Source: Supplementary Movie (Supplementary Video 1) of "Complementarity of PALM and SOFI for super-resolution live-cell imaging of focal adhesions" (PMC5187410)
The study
The authors process the same raw camera sequences with two super-resolution methods, PALM (localizing single fluorescent molecules) and SOFI (analysing correlated intensity fluctuations between pixels), and compare them for imaging focal adhesions, the protein assemblies that anchor a cell to the extracellular matrix.

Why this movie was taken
It is the live-cell test. A living mouse embryonic fibroblast (MEF) expresses paxillin, a focal adhesion protein, labelled with the photoactivatable fluorescent protein mEos2; no other treatment is described. It was imaged in total internal reflection mode at 37 °C with 5% CO2. Left panel: PALM, drawn as a histogram of localization numbers; right panel: SOFI, same field and same raw data. Both use a black-red-yellow colour scale, brighter meaning higher pixel values. There are 8 images, each built from 1,000 camera frames of 10 ms, so one per 10 s; the printed clock runs from 10 to 80 s. Scale bar 1 µm.

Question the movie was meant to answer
What do the paxillin-labelled structures look like with each method at 10 s per image, and does their position or appearance change over time?

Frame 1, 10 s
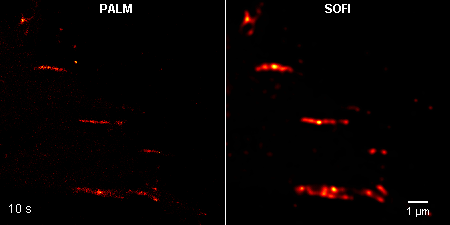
The fibroblast is gripping its substrate through focal adhesions. In these assemblies, integrins bind matrix outside the cell, while talin, vinculin and the scaffold paxillin link them to actin. From other work, myosin pulling on actin bundles elongates adhesions along the line of force, while individual paxillin molecules exchange with the cytoplasm (turnover near 0.037 per second in 3T3 fibroblasts, so about half a minute [PMC12088951]); a stable adhesion can therefore have a changing membership. The movie asks whether adhesions shift or remodel over 80 s, using mEos2-paxillin near the coverslip.

At 10 s the cell already has established, elongated adhesions. Three run nearly parallel, from about 1 to 2.3 µm long, alongside a broader composite of about 4.5 µm that forks at its outer end. Their shared orientation suggests a common axis of actomyosin tension, though actin is unlabelled. A separate assembly, in a narrow strip of cell beyond the uppermost adhesion, does not share that axis: its paxillin forms a dense focus with short branches. Sparse paxillin between adhesions in PALM probably marks unassembled protein, and its thinning past their outer ends places the cell edge there.

The smallest adhesion is a streak in PALM and two spots in SOFI. Because SOFI weights strongly fluctuating signal, such gaps need not be breaks in the adhesion.

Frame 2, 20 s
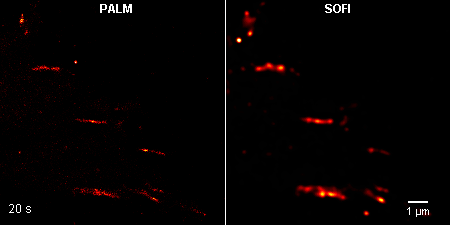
The fibroblast keeps its grip: every main adhesion stays in place and holds its orientation over these 10 s, as expected if integrins remain bound to matrix under steady tension. What changes is where paxillin is detected within them. The outer part of the middle adhesion fades to faint fragments in both reconstructions, the uppermost adhesion's outer end also weakens, and the bright spots in the composite adhesion shift to new positions along it.

Paxillin may be leaving those outer ends, but each image also samples a different, small set of photoconverted mEos2 molecules, which bleach after being read. Agreement between PALM and SOFI does not exclude this, because both use the same raw frames. One interval cannot separate exchange or disassembly from sampling.

The smallest adhesion now appears in SOFI as a spot with a faint streak, and in PALM as a slightly longer line, supporting the view that its earlier gap was not a real break.

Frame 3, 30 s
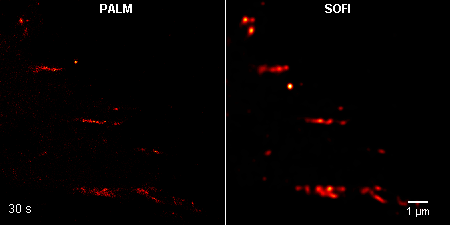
The fibroblast's adhesions hold their positions and common axis for a third image, so its grip looks stable while detected paxillin keeps redistributing within them. The middle adhesion's outer part, nearly lost at 20 s, returns in both reconstructions as a short segment in line with the main streak. Such quick recovery argues against disassembly there and fits either paxillin exchange on a persistent integrin scaffold or a new draw of mEos2 molecules. The smallest adhesion now loses most of its inner signal but keeps an outer spot; given that precedent, this is not yet evidence of turnover.

Beyond the composite adhesion's fork, where PALM showed only a sparse paxillin trail at 10 and 20 s, localizations now gather into small clusters and SOFI shows a short curved patch at the same place. It may be a small adhesion near the cell edge, or just better-sampled paxillin. The branched assembly's dense focus is about a third weaker in PALM but has not spread. The intense isolated spot near the uppermost adhesion is seen only in SOFI, with no PALM counterpart, so it should not be read as a new adhesion.

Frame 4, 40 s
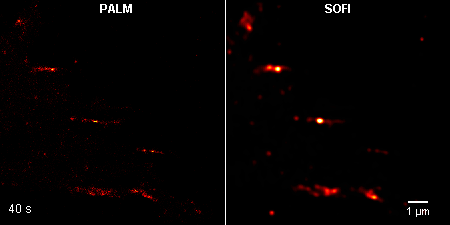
The fibroblast still holds the same adhesions along the same axis, and the smallest one confirms it: its inner part, nearly lost at 30 s, is back as a short line in PALM and a chain of faint spots in SOFI. The scaffold evidently persisted while detected paxillin came and went.

In the middle adhesion, one spot becomes intense mid-streak, at the place where paxillin has been densest since 10 s, and a similarly intense spot appears in the outer half of the uppermost adhesion. In the middle adhesion SOFI rises sharply there, but PALM collects no more localizations around the spot than before. A few nearly immobile mEos2-paxillin molecules blinking repeatedly, at an already paxillin-rich site, explain this better than new recruitment. A new spot in line at the middle adhesion's inner end, seen by both methods, does not by itself show growth.

In the composite adhesion, signal shifts toward the fork's lower branch and its brightest part lies about 0.3 µm further inward. SOFI loses most of the curved patch beyond the fork, although sparse PALM localizations remain, which weakens the case for a small adhesion there.

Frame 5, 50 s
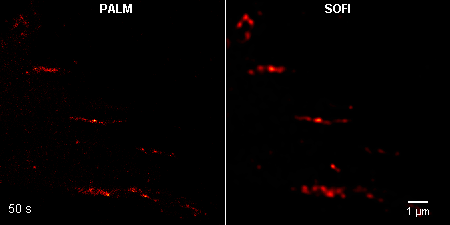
The fibroblast keeps its main adhesions anchored, but the branched assembly beyond the uppermost one opens up. Its dense focus gives way to a loose ring of paxillin patches in both reconstructions, with peak density in PALM down by about 40% since 40 s and the occupied area more than doubled. Total PALM signal there hardly changes, so the paxillin seems to have spread rather than left.

In the middle adhesion, the inner spot of 40 s is now the end of a nearly continuous streak in both methods. That places the spot within the adhesion, but whether this end is newly built or was undersampled earlier stays open. The mid-streak spot dims in SOFI but not in PALM. Its persistence at one site from the start favours a real paxillin-rich cluster, although repeated blinking can add to it.

The smallest adhesion gains an aligned spot about 0.5 µm beyond its previous outer end in both reconstructions; one interval of sparse sampling cannot show outward extension. Beyond the composite's fork, PALM's paxillin trail is denser again and SOFI regains a faint patch, partly restoring the case for a small peripheral adhesion. The new SOFI spot pair near the composite lacks a clear PALM counterpart.

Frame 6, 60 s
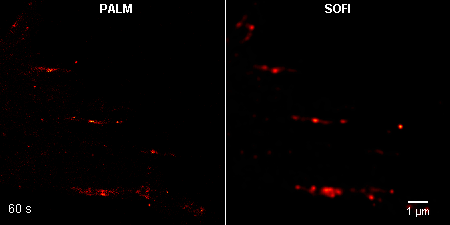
The fibroblast keeps the same adhesions on the same axis, while the branched assembly keeps rearranging. Its former focus is empty of dense paxillin; PALM now shows mainly a thin oblique line toward the inner margin of its strip of cell and a few outer patches, and its SOFI signal roughly halves. A lasting scaffold that is merely sampled differently should not relocate like this, so local remodelling is likely.

The smallest adhesion's new outer spot is still in place, though dimmer, in both reconstructions. It therefore probably marks a real paxillin site, either an outward extension or an outer part that was undersampled earlier. In the middle adhesion, the mid-streak cluster persists about 0.15 µm further inward. Inward sliding under actomyosin pull is possible, but different molecules sampled within one cluster would look the same, and the other adhesions show no matching shift. Its outer spot brightens again.

The composite adhesion shows both fork branches, with a spot just past the upper one in both reconstructions, so its paxillin scaffold there had not been lost. The PALM patch beyond the fork persists, further favouring a small peripheral adhesion. SOFI's spot pair is gone, and its bright new isolated spot lacks a PALM counterpart, so neither indicates adhesion assembly or loss.

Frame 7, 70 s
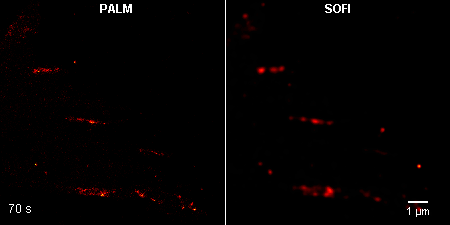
The fibroblast's adhesions stay anchored, and the middle one argues against sliding as a whole: its mid-streak cluster has moved no further inward since 60 s, so that 0.15 µm offset more likely came from sampling different mEos2 molecules within one cluster. The branched assembly is now dispersed, its paxillin spread over about 0.7 µm² across its strip of cell. The strip's outer margin still carries sparse paxillin where it did at 10 s, so the assembly loosened without visible retraction of that edge.

Paxillin detection drops at several outer ends. The uppermost adhesion loses its thin outer tail while its inner end brightens, the middle one loses its separate outer spot, the smallest loses its outer spot, and the composite keeps only its lower fork branch. The smallest's main streak is continuous in PALM but almost lost in SOFI. A shared retreat could mean distal disassembly, but similar losses reversed within 10–20 s.

Beyond the fork, PALM paxillin is denser than in any earlier image, again favouring a small peripheral adhesion. Two small spots under the cell inward of the composite appear in both methods. One lies within about 0.15 µm of a spot already seen at 50 s, so paxillin may be returning to one site; nascent adhesions and transiently immobile molecules both remain possible.

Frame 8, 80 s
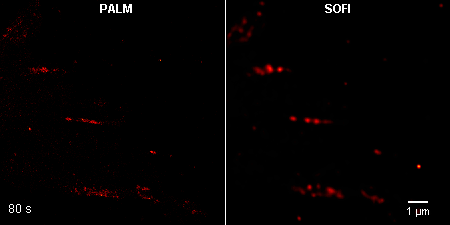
The fibroblast ends the sequence with its main adhesions in place on the same axis, but not every 70 s loss reverses. The uppermost adhesion regains a faint outer tail in both reconstructions, and PALM again shows both fork branches of the composite, though SOFI follows mainly the lower one. The middle adhesion's outer part stays nearly dark, with only sparse PALM localizations.

At the middle adhesion's other end, paxillin brightens in both methods: the inner 0.9 µm now holds about a quarter of its detected signal, against 3–4% at 10 s, while the outer end's share has dropped. This happens although total PALM signal in the image is down by a third, so thinner sampling alone does not explain it, and inward lengthening with outer-end loss becomes plausible. The smallest adhesion shrinks to a compact spot plus a faint PALM remnant of its outer site; its earlier recoveries caution against calling this disassembly.

The branched assembly remains scattered. The two spots inward of the composite are gone, so they were short-lived at most. Beyond the fork, PALM's weaker patch persists without clear SOFI support, leaving a peripheral adhesion plausible but unproven. Stable anchorage is clear for the elongated adhesions; molecular turnover is not.

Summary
The fibroblast grips its matrix through integrin-based adhesions, in which paxillin joins a scaffold linking integrins to actin. From other work, myosin activity aligns and elongates such adhesions while their paxillin exchanges with the cytoplasm within about half a minute [PMC12088951]. From 10 to 80 s, four elongated adhesions kept their places and nearly parallel axis, suggesting stable anchorage under probably steady tension. Detected paxillin kept changing within them: the middle adhesion's outer part faded at 20 s and returned at 30 s, the smallest lost inner signal at 30 s and regained it at 40 s, and several outer ends dimmed at 70 s, some recovering by 80 s. These reversals fit paxillin exchange on a lasting scaffold, or the changing set of mEos2 molecules sampled in each image.

Two changes went one way. A branched assembly near the cell edge stayed compact to 40 s, opened at 50 s and was scattered by 70–80 s. The middle adhesion gained paxillin at its inner end from 40 s and had lost most of it at its outer end by 70–80 s.

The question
The movie answers partly. PALM shows paxillin adhesions as thin, grainy streaks amid sparse paxillin elsewhere under the cell; SOFI shows smoother, beaded streaks on a darker background (10 s). Both place the four main adhesions alike, and apart from the composite's fork, whose bright part lay 0.3–0.5 µm inward at 40–60 s, the adhesions show little displacement as wholes, so position is answered for these over 80 s. Appearance changes in every image, and the branched assembly changes most. Total signal also falls, by about a third in PALM and two thirds in SOFI. Shrinking supply of mEos2 probably contributes, with SOFI responding nonlinearly to brightness [PMC5008722], so general dimming is not evidence of disassembly. The cause of local changes is not answered: exchange, remodelling and sampling can look alike, and agreement between methods is not independent, because they share raw data. Several isolated SOFI spots (20, 30, 50, 60 s) lack PALM counterparts.

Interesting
1. The branched assembly's paxillin spreads from a focus of about 0.15 µm² to about 0.9 µm², centred roughly 0.5 µm nearer the cell body (10, 50, 80 s). PALM signal there falls only about a fifth, less than in the whole image, so this looks like loosening rather than loss. The neighbouring outer margin does not visibly retract. Confidence is moderate to high for dispersal, low for its cause. Test: image a membrane marker and conventional GFP-paxillin for several minutes.

2. The middle adhesion's inner end lies about 0.6 µm farther inward at 80 s than at 10 s, in both methods, while its central cluster moves by no more than about 0.15 µm. Inward lengthening with outer-end loss would fit; sliding as a whole would not. A PALM spot beside the uppermost adhesion stays within about 0.1 µm, arguing against drift. The implied 0.5 µm per minute exceeds the typical 0.15 µm per minute of elongating adhesions in U2OS cells [PMC3726642], so sampling may have hidden part of an existing end. Confidence is moderate. Test: label actin and a second adhesion protein, and inhibit myosin with a non-phototoxic blebbistatin derivative [PMC4886532].

3. Paxillin beyond the composite's fork recurs in PALM, densest at 70 s, but only weakly or intermittently in SOFI. It could be a young peripheral adhesion. Confidence is low. Test: look for co-localized talin or integrin, and track single paxillin molecules for immobilization.

